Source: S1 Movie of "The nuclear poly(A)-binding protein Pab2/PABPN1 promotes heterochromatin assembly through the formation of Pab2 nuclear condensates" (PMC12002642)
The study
The authors work with the fission yeast Schizosaccharomyces japonicus and ask what Pab2, the ortholog of human PABPN1, does in the nucleus. Pab2 has an N-terminal domain, an RNA-recognition motif and an arginine/glycine-rich C-terminal region predicted to be disordered. Alongside work in living cells, they study the purified protein on its own.

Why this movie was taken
It is part of the in vitro assay of recombinant Pab2. No cells are filmed. Pab2 was made in E. coli as an MBP-Pab2-6×His fusion, the tags were removed with TEV protease, and the protein was diluted in buffer (20 mM Tris-HCl pH 7.5, 150 mM NaCl, 1 mM DTT). It was viewed at room temperature by label-free DIC (greyscale, no fluorescent marker) with a 40x objective; the methods say images in this assay were taken within 5 min of starting it. Single panel, 16 frames. The caption says only Pab2, taken here as the unmutated protein. Protein concentration, frame interval and the length of the black scale bar are not stated for the movie (bars in the related still figure are 5 µm).

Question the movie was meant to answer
What does purified Pab2 look like in solution, and how does anything visible behave over time?

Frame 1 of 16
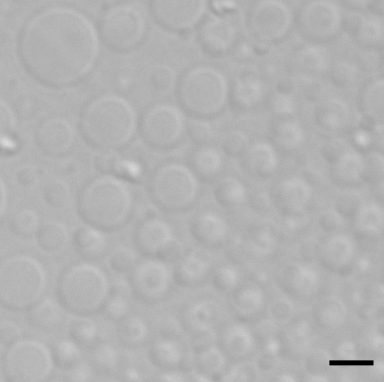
Purified Pab2 has apparently separated into two phases, with protein-rich droplets suspended in a protein-poor solution. In the cell, Pab2 works in the nucleus, where its RNA-recognition motif contacts poly(A) RNA. Here no RNA or partner protein is listed in the buffer, so Pab2 probably condenses through contacts between its own molecules. In other RNA-binding proteins, disordered arginine/glycine-rich tails make many weak, short-lived contacts of this kind, and Pab2's C-terminal region is a candidate. Removing the soluble MBP tag may also have released the protein to assemble.

The droplets show without a label because concentrated protein bends light differently from the buffer. Most have smooth, circular outlines, as expected if surface tension shapes a fluid, whereas a solid aggregate would usually be irregular. Their diameters vary widely, the largest being nearly twice the scale bar, so droplets have already grown by adding protein, by merging, or both. Many smaller ones look blurred, probably because they sit at other depths. A few compact, highly refractile bodies could be aggregates or contaminants.

Roundness alone cannot prove fluidity, since a droplet can harden after forming. The test is whether touching droplets fuse and relax into one larger sphere, or stick together without rounding up.

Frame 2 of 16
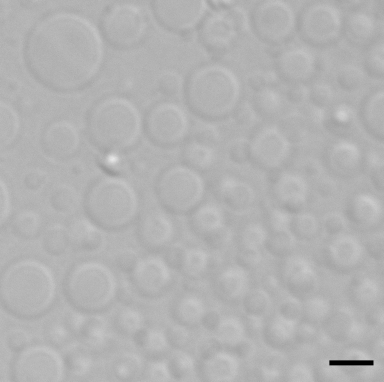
Pab2's dense phase may already show one fusion. In the upper right half of the field, one large droplet widens by about 7% while the other measurable large droplets stay the same or narrow slightly. It also moves further than they do, toward a smaller neighbour that is no longer beside it. The growth roughly matches their combined volume and the outline is already round, as expected if surface tension reshaped a fluid. Contact was not seen, and the neighbour could have been carried off or out of focus, so this is only a candidate.

Elsewhere the larger droplets keep their neighbours and shift together by a small fraction of their diameters, which points to flow or stage drift rather than attraction. Neighbours that have not merged say little about fluidity, because apparent overlaps can be droplets at different depths.

The smaller droplets have rearranged so much that most cannot be matched between frames. Brownian motion displaces small bodies more than large ones, and flow at other depths may add to this. The compact refractile bodies also move independently, two of them against the large droplets' drift. One looks elongated, then compact, probably because it tumbled, so these bodies do not appear fixed to the droplets.

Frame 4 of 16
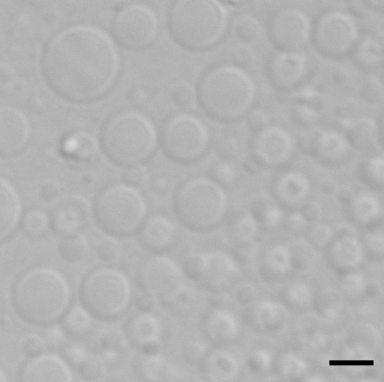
Pab2's dense phase now shows more convincing fusions, which point to fluid droplets. Early in the interval, a large droplet near the centre enlarges by about 12% in diameter and moves further than its neighbours, toward the spot where a smaller droplet has disappeared. At the upper edge, another large droplet widens as the smaller droplet at its lower right vanishes. Next, the right-hand member of the close central pair widens by about 13%, again shifting toward a blurred neighbour that is lost. Growth roughly matches the combined volumes, and the products are already round, so surface tension probably reshaped them within about one frame interval. Contact was not caught, and the smaller droplets could instead have left focus.

Lower down, two shapes are not round. One pale droplet is pear-shaped, its narrow side pointing to where a smaller neighbour lay; beside it, a two-lobed outline joins a larger and a smaller droplet. Either may be a merger still relaxing, or two overlapping droplets.

Other large droplets barely change size, so growth is local, as merging predicts, rather than general uptake of dissolved Pab2. One refractile body now overlaps or abuts a small droplet, but attachment is unproven.

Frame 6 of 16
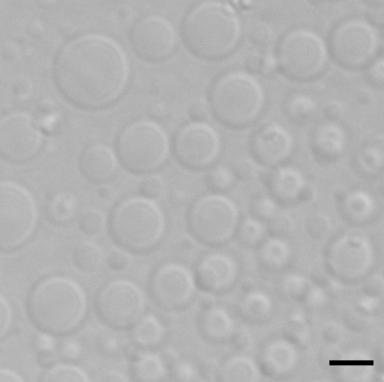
Pab2's dense phase is coalescing, and this interval gives the clearest evidence yet that the droplets are fluid. At the upper right, two similar mid-sized droplets, one directly below the other, are replaced by a single larger round droplet between their former positions. Its neighbour on the outer side also widens by about a tenth and moves toward a small droplet that vanishes. Left of the centre, a large droplet widens and shifts toward a smaller neighbour that is lost. In each case the growth roughly matches the combined volumes, which defocus alone would not explain. Merging reduces total surface area, so surface tension probably drives the rounding.

Contact and necking were again missed in these, so the merged shape forms within about one frame interval. Another enlarging droplet, among the crowded smaller ones, passes through an uneven outline before becoming rounder, perhaps a slower or later-caught relaxation.

The two earlier distorted shapes turn out differently. The pear-shaped droplet is now sharp and round with nothing inside its outline, which favours a relaxing merger. The two-lobed one shows a second outline within it, so its droplets more probably overlap at different depths.

The refractile body has left the small droplet and now abuts or overlaps another, arguing against firm attachment to the first.

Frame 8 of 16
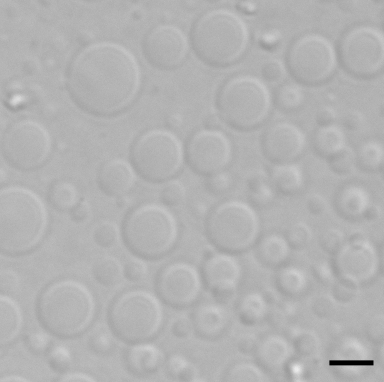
Pab2's dense phase keeps coarsening by coalescence, with two more probable mergers early in this interval. Low in the field, a large droplet widens by just under a tenth and shifts toward a blurred neighbour that disappears. Near the centre, another widens slightly as it moves toward a small adjoining droplet that also vanishes. Each moves further than the shared drift, as expected when two masses combine, and the growth roughly fits the added volume. Both products are already round, then hold their size, favouring discrete fusions over steady uptake of dissolved Pab2.

Overlap alone does not cause merging. A small droplet seen within a larger one's outline later emerges from its lower edge, so the two probably lay at different depths. Closely spaced large droplets also stay separate, perhaps still divided by a thin layer of solution.

The refractile body near the left-hand droplet moves away, so it was not firmly attached there.

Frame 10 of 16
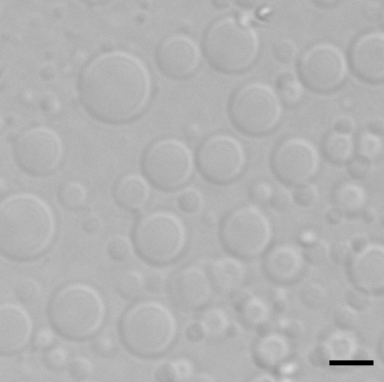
Pab2's dense phase is still coalescing, with at least three probable mergers in this interval. Early on, a large droplet right of centre and another low in the field each widen and move beyond the shared drift toward a smaller neighbour directly below, which vanishes. Later, two similar small droplets give way to one larger round droplet near their midpoint. The growth roughly fits the combined volumes each time, and no neck is caught, so relaxation is again faster than about one frame interval. Fusion of near-equal droplets, like the pair seen earlier, shows that droplets of several sizes remain fluid.

Not every change is fusion. A sharp droplet in the lower centre and its upper-right neighbour turn pale together, with little change in size, while other nearby droplets stay sharp. The two probably moved in depth together, though they remain separate. The adjacent large pair at the centre still has not merged.

One refractile body now crosses the upper rim of a large droplet, interrupting its outline, but without visibly mixing into it. It may be attached or only overlapping.

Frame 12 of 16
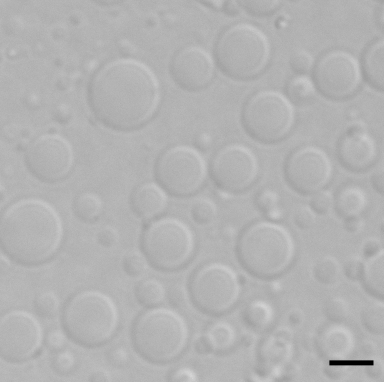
Pab2's dense phase is still coalescing, and one merger now involves larger partners. Right of centre, a large droplet and its mid-sized lower neighbour sit edge to edge without merging. By the current frame they have been replaced by one round droplet between their former positions, about a tenth wider than the larger partner, as their combined volume predicts. A thin film of solution probably had to drain first, or the droplets had to reach the same depth. Once joined, surface tension rounded them within about one frame interval.

Two other probable mergers came earlier. Two similar small droplets near the right edge became one. The pale lower-centre droplet merged with its blurred neighbour into a sharp droplet, which supports the earlier reading that it had shifted in depth. The larger product may be settling, since bigger dense droplets sink faster.

The refractile body has left the large droplet's rim, whose outline is complete again, so it was overlapping or only loosely attached. The large central pair remains separate.

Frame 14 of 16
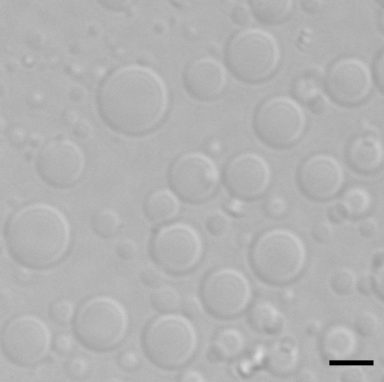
Pab2's dense phase does not visibly coarsen over this interval. No convincing merger is seen, and the large droplets stay round while drifting together. Without coalescence none of them grows; instead nearly all narrow slightly, by about 1 to 3%. Earlier enlargement therefore came mainly from mergers rather than uptake of dissolved Pab2. The slight narrowing could mean that droplets lose protein or water, or change depth or shape against the glass. Contact seems to limit coarsening, since relaxation was quick in earlier mergers. The central large pair still has not fused, and a narrow gap remains between its members.

The small clustered droplets below the upper-right droplets rearrange but still show separate outlines. The lower-centre droplet formed by the recent merger stays single, sharp and round, which supports that fusion. A smaller droplet to its lower right blurs as a second outline overlaps it, which could be an approach or a difference in depth.

One refractile body leaves a small droplet and moves against the drift to below the right-hand member of the central pair. Another bright spot now overlaps the left member's inner rim. An irregular refractile clump low in the field does not round up, so it is probably an aggregate or contaminant rather than fluid Pab2.

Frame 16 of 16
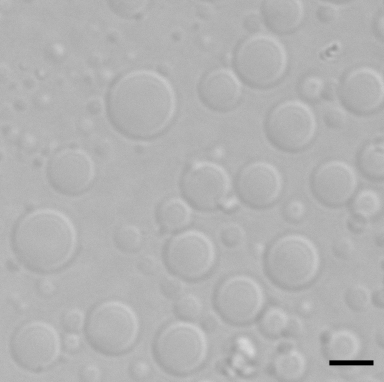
Pab2's dense phase ends the movie as separate droplets, still without a convincing merger or measurable growth in the large ones, whose widths hold or shrink by about 1%. Coalescence is therefore intermittent. One upper droplet outruns the shared drift until its edge appears to meet its larger neighbour, yet both stay round. The central pair also remains apart, with a narrow gap that does not close, so its members may never have touched; solution films or small depth differences could also separate them.

The large lower-centre droplet from the earlier merger remains single and round. At its lower right, the smaller outline seen overlapping the small droplet there now lies beside it, with both still distinct. This favours overlap at different depths rather than fusion of those two.

The bright spot shifts from the left central droplet's inner side to its upper edge without mixing in. The irregular clump now obscures a small droplet; engulfment cannot be distinguished from overlap.

Overall, purified Pab2 forms droplets that probably behave as fluids, mainly because several earlier droplet pairs were replaced by single round droplets of roughly their combined volume.

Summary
Purified Pab2 separates into protein-rich droplets in a protein-poor solution, probably through weak contacts between its own molecules. Droplets are already present in frame 1, so their formation was not recorded. Their round outlines suggest that surface tension shapes them. Times are frame numbers because the interval is unknown.

A first candidate merger falls between frames 1 and 2, and clearer ones follow by frames 3 and 4. Between frames 4 and 6, two similar upper-right droplets are replaced by one round droplet near their midpoint, roughly as their combined volume predicts. More mergers follow through frame 12, including a large droplet that takes in its mid-sized lower neighbour, and a lower-centre pair whose product stays single, sharp and round to the end. Rounding usually takes no more than about one frame interval. Frames 14 and 16 show no convincing merger, although many droplets are close, so encounter or film drainage probably limits coarsening. The field becomes less crowded, through merging, settling or flow that cannot be separated. An irregular refractile clump stays unrounded and is probably aggregate or contaminant.

Between mergers the large droplets do not grow. Nearly all narrow slowly instead, so each one's width rises in steps at fusions and declines slightly in between.

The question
Purified Pab2 appears as smooth, round droplets of widely varying size, the largest nearly twice the scale bar across in frame 1. They drift, sometimes coalesce and become round again, so they behave as probable liquids. The movie answers the question partly. Droplet appearance is clear throughout. The best fusion evidence is frames 4 to 6 and 10 to 12, where position and size both fit merging. One pair was seen nearly edge to edge before it fused, and a pear-shaped droplet in frame 4 may be a relaxing merger, but no neck was clearly caught. Fluidity is therefore inferred. Purified mouse PABPN1 also forms fusing droplets, weakened by loss of its disordered N-terminal part or its RNA-recognition motif (PMC9616507), although that assay contained a crowding agent. So Pab2's C-terminal region is not the only candidate. The movie cannot show internal molecular mobility, which region of Pab2 drives assembly, or whether this happens in the nucleus. DIC alone also does not identify the droplet contents.

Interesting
1. Narrowing is general. Between frames 5 and 16, large droplets that do not merge lose about 6 to 10% of their width whatever their size, and the largest loses about 13% over the whole movie. The right member of the central pair ends wider than it began only because it jumped in width by frame 4, probably by fusion, with a smaller rise by frame 10. Ostwald ripening should instead enlarge big droplets, and simple dissolution should shrink small ones fastest. Loss of water from the dense phase, rounding up from the glass or a steady change in depth fit better, but the movie cannot choose. The narrowing is fairly sure, its cause is not. Timed z-stacks of labelled Pab2 would measure true volume.

2. Tiny droplets lie beside the largest droplet in frames 12 and 16, where little was visible in frame 1. Most lie on its trailing side, in a region outside the field in frame 1 that drift later brought into view. Inflow therefore probably explains most of them, and new nucleation is not needed. A sealed, flow-free chamber with z-stacks would test this.

3. The central pair stays side by side without fusing from frame 1 to 16, while other pairs merge. Its members keep a small gap, about one-eighth to one-fifth of the scale bar, so lack of contact is the simplest reason. A solution film, surface charge, adhesion to glass or hardening remain possible. Persistence is certain, the barrier unknown. Optical tweezers could press droplets together at different salt concentrations and ages, and FRAP could test hardening.

